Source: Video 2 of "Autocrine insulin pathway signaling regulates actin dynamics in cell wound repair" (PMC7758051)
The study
The authors use a laser to wound the cortex of the early syncytial Drosophila embryo (nuclear cycle 4-6), a single large cell with many nuclei, film the repair, and test what transcription, translation and signalling do in it.

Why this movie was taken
It compares embryos injected with buffer or a drug about 5 min before wounding. Four panels, left to right: A, buffer only (control); B, alpha-amanitin (blocks transcription); C, puromycin (causes premature chain termination in translation); D, cycloheximide (blocks translational elongation). All express the actin reporter sGMCA (GFP fused to the actin-binding part of moesin), shown in grey: brighter means more actin. Confocal projections. The graph under each panel is the smoothed intensity along a 10-pixel-wide line across the wound area (arbitrary units; grey band, 95% CI; left to right is top to bottom of the image); its vertical scale differs between panels and can change. The first frame is unwounded (UW); the printed clock then gives seconds after wounding, to 1800 sec. Frames every 30 s for 15 min, then every 60 s. The laser target was 16 x 15.5 µm; no scale bar. A grid of bright dots in the wound may be laser scoring of the vitelline membrane.

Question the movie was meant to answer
How does actin behave after a laser wound in each treatment, and does it differ from the buffer control?

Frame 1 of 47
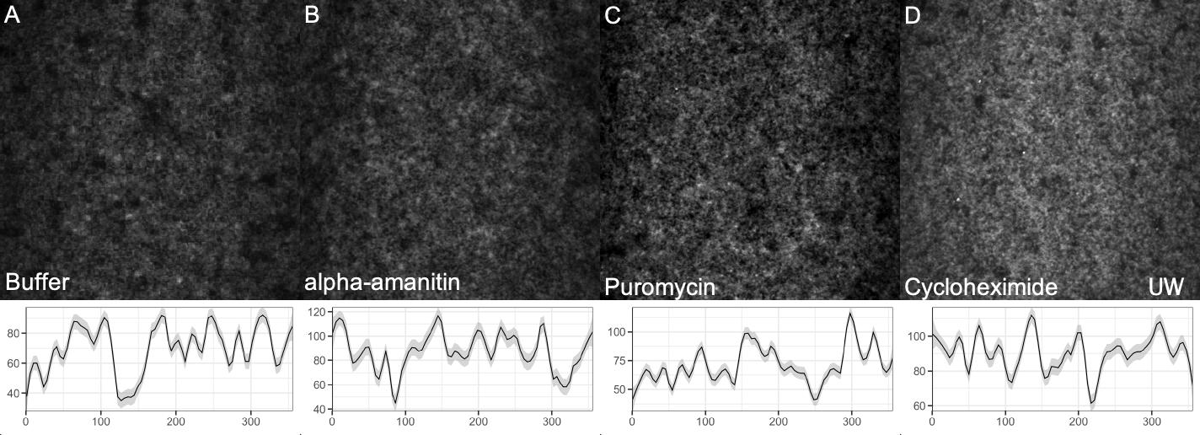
The early Drosophila embryo is one large cell whose nuclei share a common cytoplasm. At cycles 4-6 most nuclei still lie deep in the interior, so this surface is plasma membrane backed by a thin actin cortex, which sGMCA reports by binding filaments. Other work shows that a breach admits calcium, vesicles help plug the hole, and Rho-family GTPases organise actin and myosin into a ring that closes the wound before the cortex is remodelled back to normal.

The embryo is stocked with maternal mRNA and protein, and its own genome is nearly silent, so repair could run entirely on existing components. The drugs test that: alpha-amanitin blocks new transcripts, while puromycin and cycloheximide block new protein by different routes.

All four cortices are still intact and at rest. Actin forms a fine, mottled meshwork with small brighter clusters, probably short-lived filament patches or surface projections, and no hole or ring. The profiles fluctuate irregularly without a paired peak, so even the buffer embryo's dip is ordinary patchiness. About five minutes of drug has therefore not grossly disrupted the cortex. The cycloheximide embryo looks somewhat brighter, but one embryo per treatment cannot separate a drug effect from differences in reporter level or focus.

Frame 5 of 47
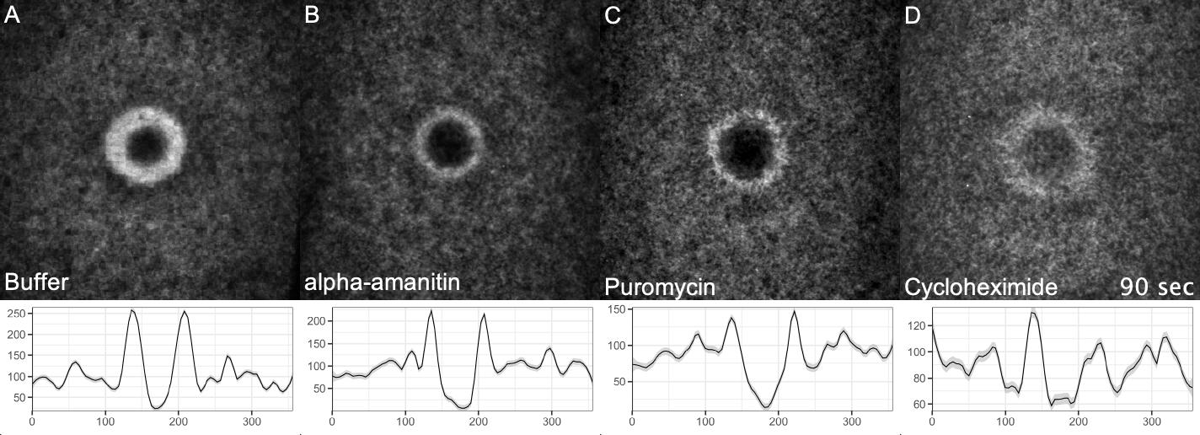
The embryo has been breached and is repairing itself. At 0 sec the laser leaves an actin-poor hole in each cortex. By 30 sec the buffer and alpha-amanitin holes have widened slightly across the embryo, probably because the tensed cortex recoils, and actin is only starting to gather at the edge. All four wounds have an actin ring of similar radius by 60 sec, too soon for much new transcription and translation, so stored maternal components can probably start assembly, likely through calcium and Rho-family signalling.

The rings differ by 90 sec. Buffer actin is dense and continuous. Alpha-amanitin's ring is thinner and, averaged around the wound, rises only about half as far above the nearby cortex. Puromycin's ring is ragged and cycloheximide's is diffuse and uneven, both no stronger than alpha-amanitin's. From 60 to 90 sec the ring radius shrinks by about a quarter in buffer and alpha-amanitin but by only about a seventh under the translation blockers. That suggests weaker actin accumulation in all three drugs and weaker contraction when translation is blocked, perhaps from loss of short-lived proteins, though each is one embryo. Cycloheximide's brighter wound interior could be residual actin or out-of-focus signal.

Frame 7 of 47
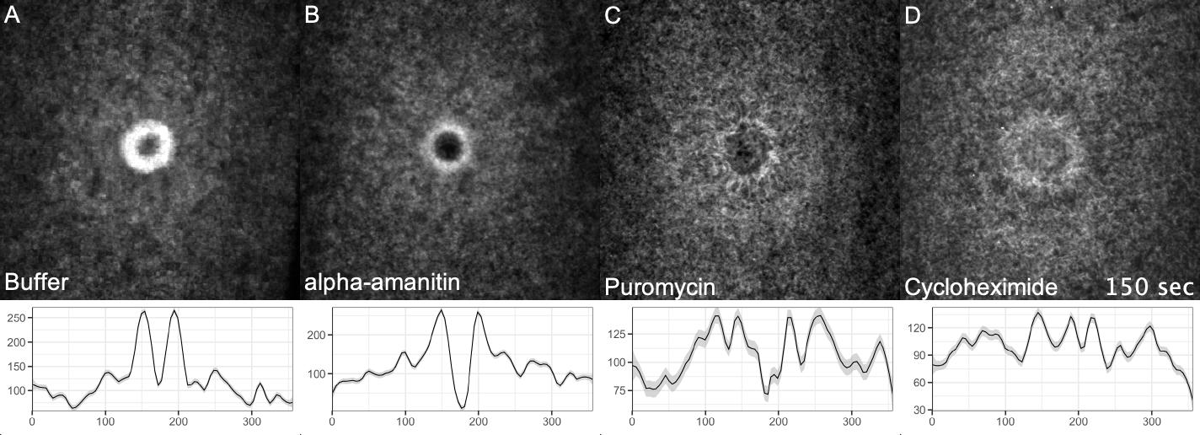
The control and alpha-amanitin embryos are drawing their wounds closed, while the translation-blocked embryos close more slowly and without a concentrated ring. Between 90 and 150 sec the ring radius falls about 40% in buffer and slightly less in alpha-amanitin, against roughly a fifth under puromycin or cycloheximide. Alpha-amanitin's inward pull is therefore close to normal, although its ring stays only about three-fifths as far above the cortex as buffer's; the two look equal in the profiles only because both are clipped.

Actin is also returning inside the buffer wound, probably as new cortex, whereas alpha-amanitin's centre stays nearly empty, so infilling lags.

The response reaches well beyond the ring. Cortex far from the wound brightens in all four embryos, strongest around 120–150 sec, so this spread does not depend on the drugs. It may reflect actin assembly driven by the calcium rise, which spreads widely in this study's calcium recordings.

Puromycin's ring is fraying into short radial streaks, and actin just outside now matches it; perhaps filaments are pulled inward without being bundled around the edge. Cycloheximide's ring barely exceeds the actin patches within the wound. Both suggest poor ring organisation as well as weak recruitment.

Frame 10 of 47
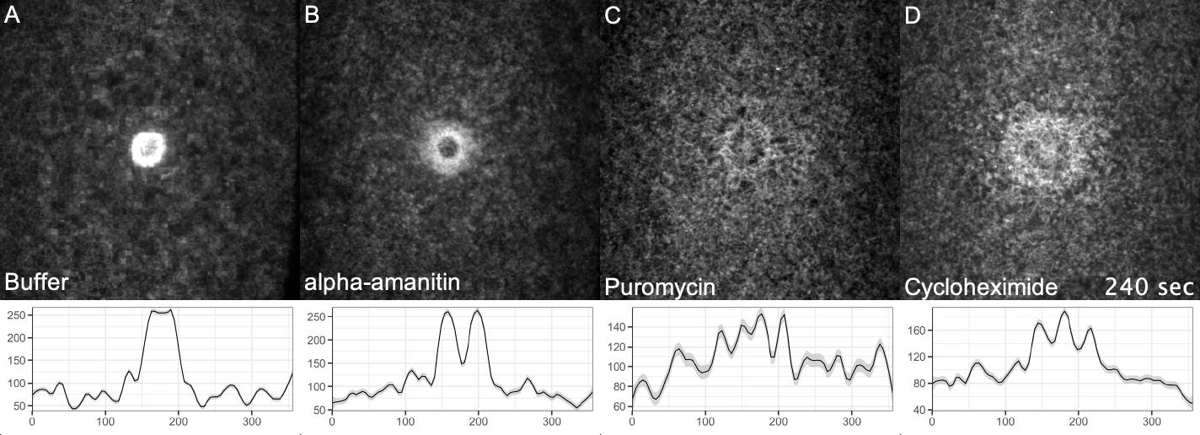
The buffer embryo has almost closed its wound. Its ring radius shrinks by another third between 150 and 240 sec while actin fills the centre, and the profile's two peaks merge by 210 sec into a clipped plateau; the plug still has a slightly dimmer core. The surrounding actin halo fades in all four embryos, perhaps because filaments are drawn into the wound or turned over.

The alpha-amanitin embryo is now falling a little behind. Its ring shrinks by about a quarter, and although actin is rising in the centre, a clear gap remains at less than half the brightness of the rim. A broader actin skirt surrounds the ring, perhaps reflecting looser compaction.

The translation-blocked embryos fill their wounds without contracting a tight ring. Puromycin's ragged ring creeps inward a little further before its central gap disappears into meshwork. Cycloheximide's actin climbs from about 130 to 190, highest centrally, but its outer peaks move in by only a tenth. Actin recruitment there looks delayed rather than absent; organisation into a contractile ring remains the clearer defect.

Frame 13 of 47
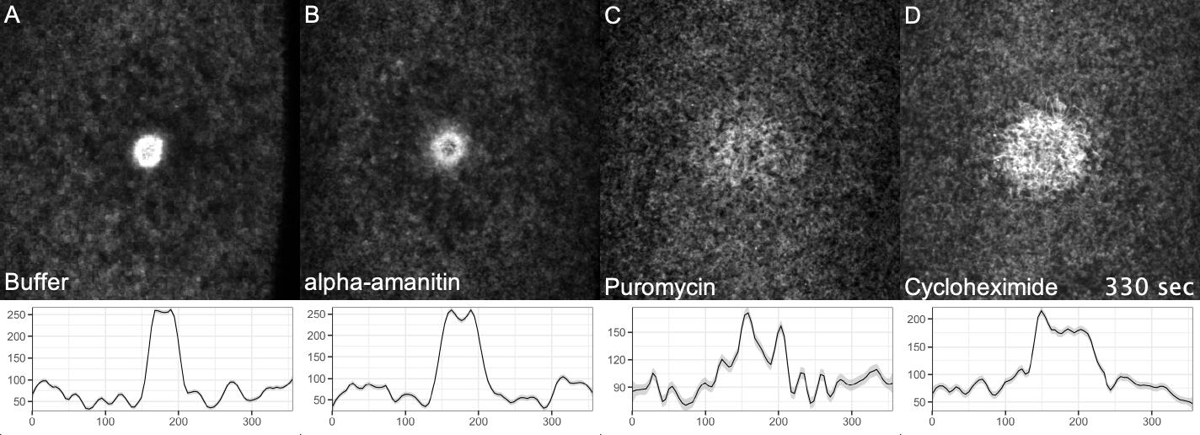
The alpha-amanitin embryo keeps closing at about the control's pace, but roughly a minute behind it. Its ring at 330 sec has the radius that buffer's had near 270 sec, and the gap between them neither opens nor shuts. Actin in its centre rises to about two-thirds of the rim's brightness, so the hole is filling but still visible. The loose actin skirt thins, probably as filaments are compacted into the ring or disassembled outside it. Its contraction therefore looks delayed rather than failing. The buffer embryo's dense plug shrinks only slightly, so its fast closure phase is over.

The cycloheximide embryo keeps adding actin across the whole wound, with a plateau of 180 and one edge near 215, but the patch barely narrows. Filaments are evidently accumulating there without being organised into a constricting ring, perhaps because signals that confine actin and myosin to the edge are weak or misplaced. Recruitment there appears uncoupled from contraction. The puromycin embryo loses its last hint of a ring, leaving a weaker, grainy patch peaking near 170.

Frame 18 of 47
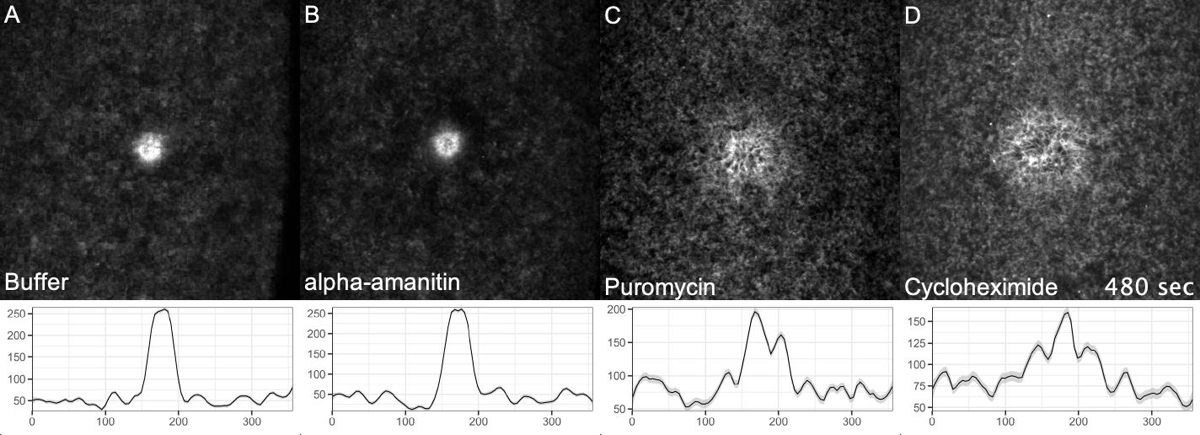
The alpha-amanitin embryo completes its closure, still about a minute behind the control. Its ring tightens until the central gap fills near 480 sec, leaving a compact plug almost as narrow as buffer's. The buffer plug shrinks slightly, becomes lobed and, after about 420–450 sec, starts to dim at its core, so disassembly is probably beginning. Surrounding cortical actin also dims in both, through turnover or photobleaching.

The two translation-blocked embryos now diverge. Puromycin's actin strengthens from about 170 to 195 as its two main peaks move roughly a quarter closer together, and short filaments gather around a few small central gaps. Some slow inward pull therefore survives in this embryo without an organised ring. The cycloheximide embryo instead loses actin after about 360 sec, falling from a broad plateau near 180–200 to a single 160 peak with shoulders near 120. Its patch opens into a fibrous mesh but hardly narrows, suggesting that filaments are disassembling faster than they are replaced, without first having constricted the wound area.

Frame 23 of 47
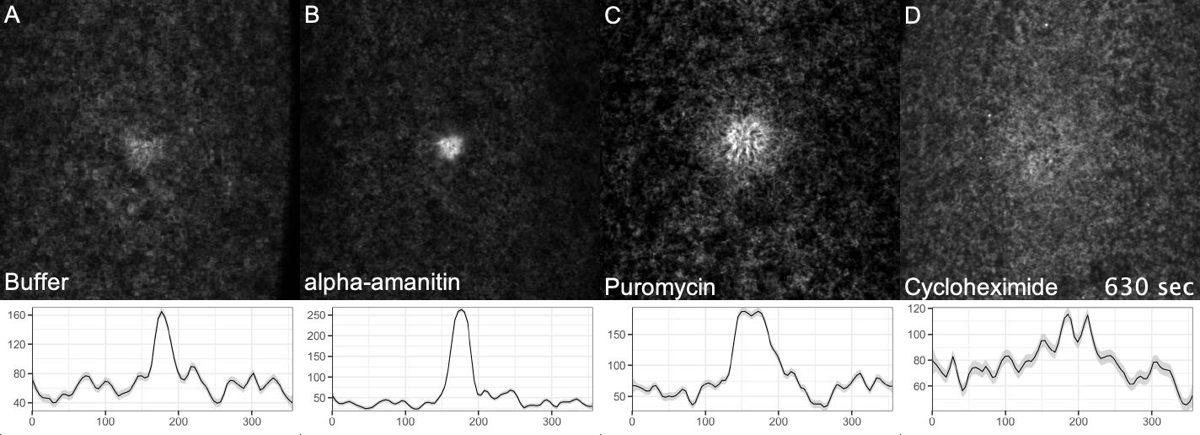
The buffer embryo has moved from closing its wound to dismantling the repair actin. Its plug loses about a quarter of its excess actin by 540 sec and is down to roughly a third by 630 sec, while the nearby cortex holds steady. That local loss points to filament disassembly rather than photobleaching; the buffer profile shows it only after 540 sec because its peak was clipped.

The alpha-amanitin embryo has barely begun this step. Its plug holds steady until about 570–600 sec while narrowing slightly, and by 630 sec has lost only about a tenth of its actin. It closed later and now lags in clearance by two to three minutes.

The puromycin embryo is still holding filaments drawn to the wound. Its two peaks merge into one near 190, and radial strands separated by dark gaps converge on a slightly smaller patch, as expected if actin flows or is pulled inward without a peripheral ring. The cycloheximide embryo's mesh fades to about 115 over a background near 75, mostly by 570 sec. Actin loss there evidently does not require prior tight constriction; low actin contrast alone cannot show whether the membrane has sealed.

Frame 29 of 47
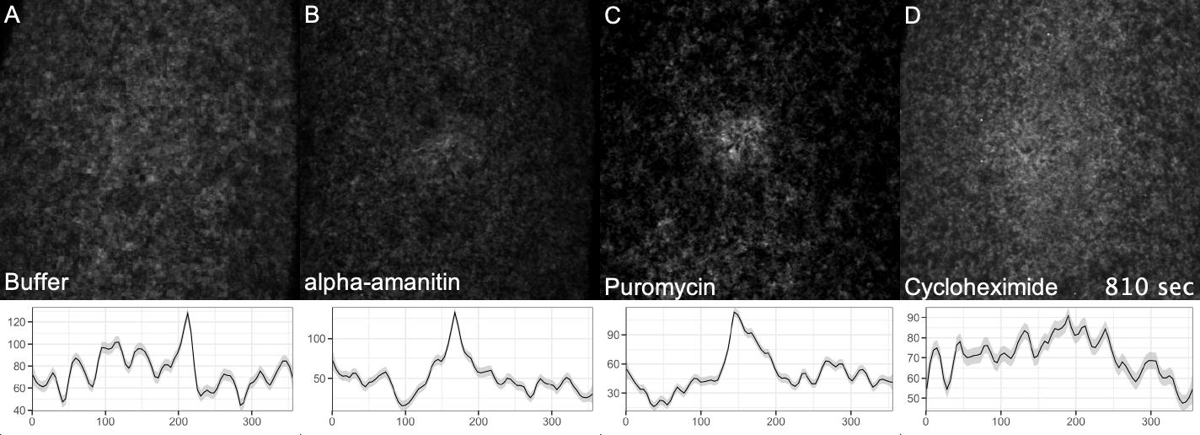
The buffer embryo has finished clearing its repair actin. The last remnant frays into short strands and is lost in the mottled cortex by about 690–720 sec. Its whole cortex then brightens by about a quarter, peaking near 780 sec; because this is not centred on the wound, it is probably a cortical fluctuation rather than repair.

The alpha-amanitin embryo is dismantling its plug about two to three minutes later than buffer. The plug thins steadily and is at half strength by about 750 sec, against about 585 sec in buffer. Fine strands radiate from it from about 690 sec, perhaps cortical bundles still anchored to the plug or unmasked as it thins, before only a diffuse patch remains. The similar pace of loss supports clearance being delayed, not blocked, so it probably needs little new transcription.

The puromycin embryo has switched from gathering actin to losing it: after about 630 sec its patch fades and its strands break into grain. Its whole cortex slides along the embryo's long axis by roughly half a wound width until about 720 sec, then starts back, while dimming strongly. Cortical contraction could produce that, although focus may contribute. Cycloheximide's broad mesh keeps fading slowly without visibly constricting.

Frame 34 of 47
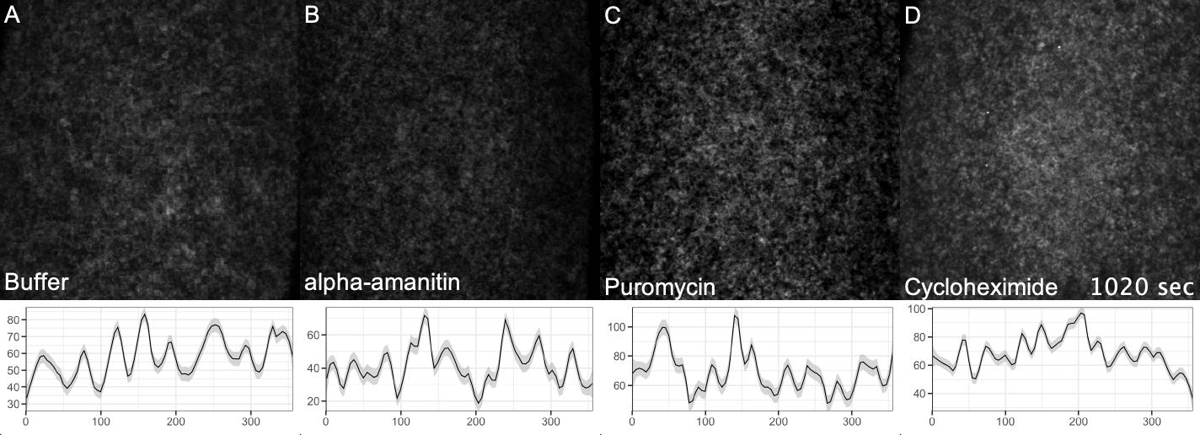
The puromycin embryo finishes clearing its repair actin. The grainy patch, still about twice its surroundings at 810 sec, loses contrast until it merges with the cortical mottle by about 960 sec, some four minutes after buffer. The surrounding cortex meanwhile roughly doubles in brightness as the sheet finishes sliding back toward its earlier position, which argues against bleaching as the cause of the earlier dimming and suggests cortical actin is recovering, although a focus shift could contribute. Removal of filaments therefore does not require a normal ring to have formed first.

The alpha-amanitin embryo's last diffuse patch is gone by about 870–900 sec, so its clearance was delayed but completed. The buffer cortex eases back from its earlier brightening by about 960 sec, and one bright filament cluster that lasted from 810 to 870 sec disappears.

The cycloheximide embryo keeps fading, but slowly. A low excess of actin still sits over the former wound, about a fifth above cortex at the same height on the curved surface. Before wounding there was no such excess, so this is probably lingering repair actin rather than curvature alone.

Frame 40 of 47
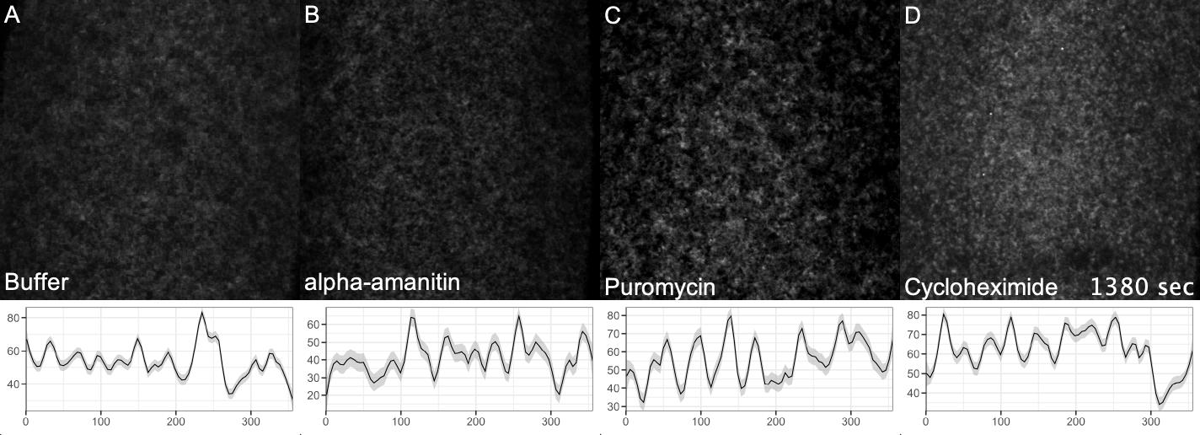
All four embryos are now maintaining cortex rather than repairing it: none rebuilds a ring, plug or hole, so the wound response does not visibly restart. The buffer cortex brightens broadly by about a third, peaking near 1200 sec, then falls back by 1380 sec. This is its second such rise, about seven minutes after the one near 780 sec, and again is not centred on the wound, so it looks like a recurring cortex-wide fluctuation; a focus change remains possible. Alpha-amanitin's fine meshwork stays steady and faint, with no such rise.

The puromycin embryo's cortex dims by about a third, lowest near 1320 sec, and becomes coarser, with actin clusters separated by darker gaps. Its filaments may be clumping or the fine mesh thinning, though focus could contribute. The recovery before 1000 sec was thus one swing of a slow fluctuation rather than a lasting return.

The cycloheximide embryo dims smoothly without swings. A slight wound-centred excess is still detectable at 1200 sec and has nearly gone by 1380 sec, leaving the broad band expected of a curved surface. Its repair actin has therefore cleared most slowly of the four, though by then the excess is faint.

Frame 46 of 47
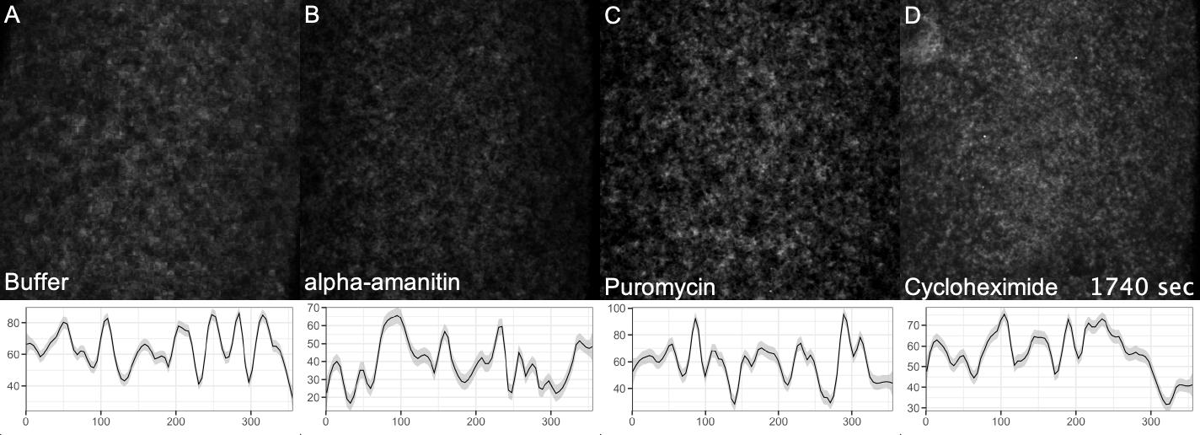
All four embryos keep a wound-free cortical pattern, with no ring, plug or hole re-forming, so the repair response stays off. The buffer cortex brightens a third time, by about 40% from 1380 to 1620–1680 sec, and then eases. The peaks near 780, 1200 and 1650 sec are seven to eight minutes apart, which makes isolated focus shifts less likely. In other work the cortex contracts most strongly in cycles 4–6, which together last about 30 minutes [PMC10645513], so a pulse linked to the nuclear cycle is plausible. The other embryos complicate this: puromycin's cortex also swings, with peaks near 960 and 1560 sec, whereas alpha-amanitin's stays flat although early cycles should not need transcription.

Puromycin's coarse actin clusters rearrange between frames but persist, so its cortex has not regained a fine texture.

The cycloheximide cortex only declines. From about 1560 sec a rounded actin-rich patch appears at the edge of the field and more of it shows by 1740 sec; because it is cut off by the edge, it may be growing or moving into view. It lies far from the wound, so it is probably a separate cortical structure or surface bulge rather than renewed repair.

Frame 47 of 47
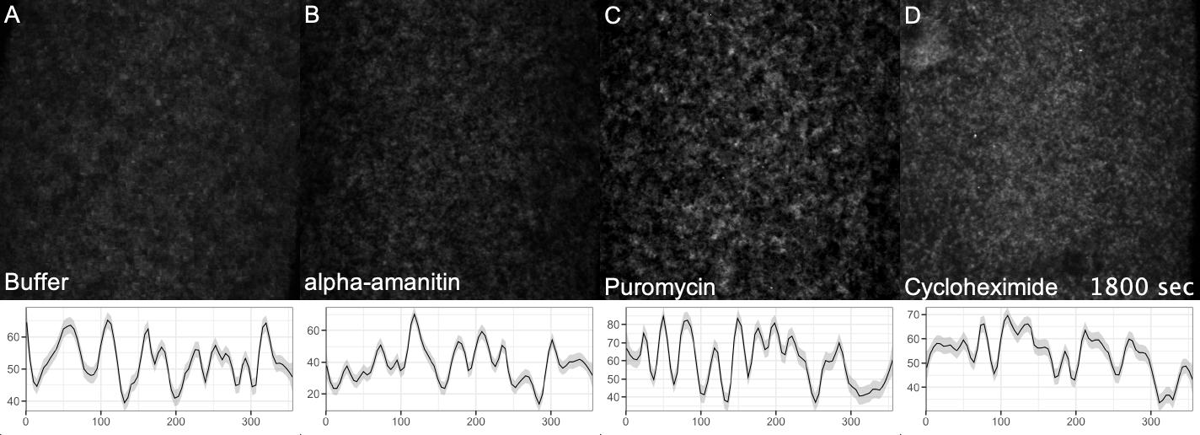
The buffer embryo's third cortex-wide rise in actin ends, with the whole mesh dimming together. Like the earlier two it is transient, which fits a cycle-linked pulse, although focus drift remains possible. The other cortices keep turning over without renewed repair: alpha-amanitin's fine mesh is unchanged, puromycin's coarse clusters rearrange, and cycloheximide's distant patch persists.

Across the movie, all four embryos assemble some wound actin and later lose it. Alpha-amanitin weakens the ring but mainly delays closure, by about a minute, and clearance, by two to three; both translation blockers impair ring organisation and contraction early. Because puromycin and cycloheximide act differently, their shared defect points toward a need for ongoing protein synthesis, either to make new repair factors or to replenish short-lived ones. An indirect route is also possible: in later syncytial embryos, cycloheximide holds the cycle in interphase [PMC4331435], and cycle state could change how the cortex responds. Their later courses differ, however, with puromycin's actin drawing inward and cycloheximide's fading in place. With one embryo each, variation between embryos could account for that, and actin alone cannot show when the membrane sealed.

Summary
The early fly embryo repairs a hole in its single shared cortex by gathering actin at the wound edge, drawing the edge inward and then dismantling the repair actin. All four embryos showed actin rings of similar radius by 60 sec, suggesting that stored maternal components can start assembly, and cortex well away from the wound also brightened in all four, strongest near 120–150 sec. The buffer embryo's dense ring closed to a plug by about 210–240 sec. The plug began to fade around 450 sec, was half gone by about 585 sec and cleared by about 690–720 sec. With transcription blocked, the ring was about half as strong at 90 sec and, after 150 sec, closed about a minute behind buffer. Its central gap filled by about 480 sec; clearance began near 600 sec, was half done by about 750 sec and ended by 870–900 sec. The puromycin embryo's ragged ring frayed by 150 sec, then its actin gathered inward as radial strands until about 630 sec and cleared by about 960 sec. The cycloheximide embryo built a broad patch that peaked around 330–360 sec, barely narrowed, lost about three-quarters of its excess by 630 sec and left a faint remnant until about 1200–1380 sec. No embryo re-formed a ring, plug or hole through 1800 sec.

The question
The movie answers partly. In buffer, actin forms a tight, contracting ring, then a plug, then clears. All three drug-treated embryos differ. Alpha-amanitin weakens the ring but mainly delays this sequence (frames 5, 10, 18, 23 and 29). Puromycin and cycloheximide weaken and disorganise the ring and slow its contraction by 90–150 sec (frames 5, 7 and 10), then diverge: puromycin's actin converges, whereas cycloheximide's disperses in place (frames 18 and 23). Wound actin eventually clears in all four. A control embryo without injection in a companion movie of the study closed by 210 sec and lost half its plug by about 570 sec, like buffer, but a faint patch lingered past 1000 sec. The start of clearance is therefore a firmer difference than its end. One embryo per treatment, clipped profiles and possibly different display scaling limit comparison, and actin alone cannot show membrane sealing or which new products are needed.

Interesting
1. The puromycin embryo's actin forms radial strands converging on the wound (about 480–660 sec). Cortical flow may continue without circumferential bundling; in this system Rho is needed to organise the ring, whereas Rac and, less so, Cdc42 drive actin toward the wound [PMC9497110]. The pattern is clear but its cause is uncertain. Imaging myosin and active Rho-family GTPases, and tracking actin flow in more embryos, would test this.

2. Wound actin clears without a normal ring having formed, in both translation-blocked embryos. Disassembly may follow its own timer or a sealing signal. I am fairly confident of the loss, less so of the independence. Imaging dye entry and calcium alongside actin, and comparing when sealing and clearance occur, would help separate these.

3. The buffer cortex brightens broadly three times, near 780, 1200 and 1650 sec, and puromycin's swings too, with peaks near 960 and 1560 sec and a sliding of the whole cortex out and back around 600–840 sec. The cortex contracts with the nuclear cycle at these stages [PMC10645513], so these may be cycle-linked pulses. Against that, alpha-amanitin's cortex stays flat, and a full translation block should stop cyclin being remade, as cycloheximide's flat cortex would fit. Several knockdown embryos in the companion movie show similar rises and its control only weak ones, so they need not depend on injection. Confidence is moderate that the rises are real, low on their cause. Imaging histone alongside actin would show whether they track mitosis, and a drug arresting the cycle should abolish them.

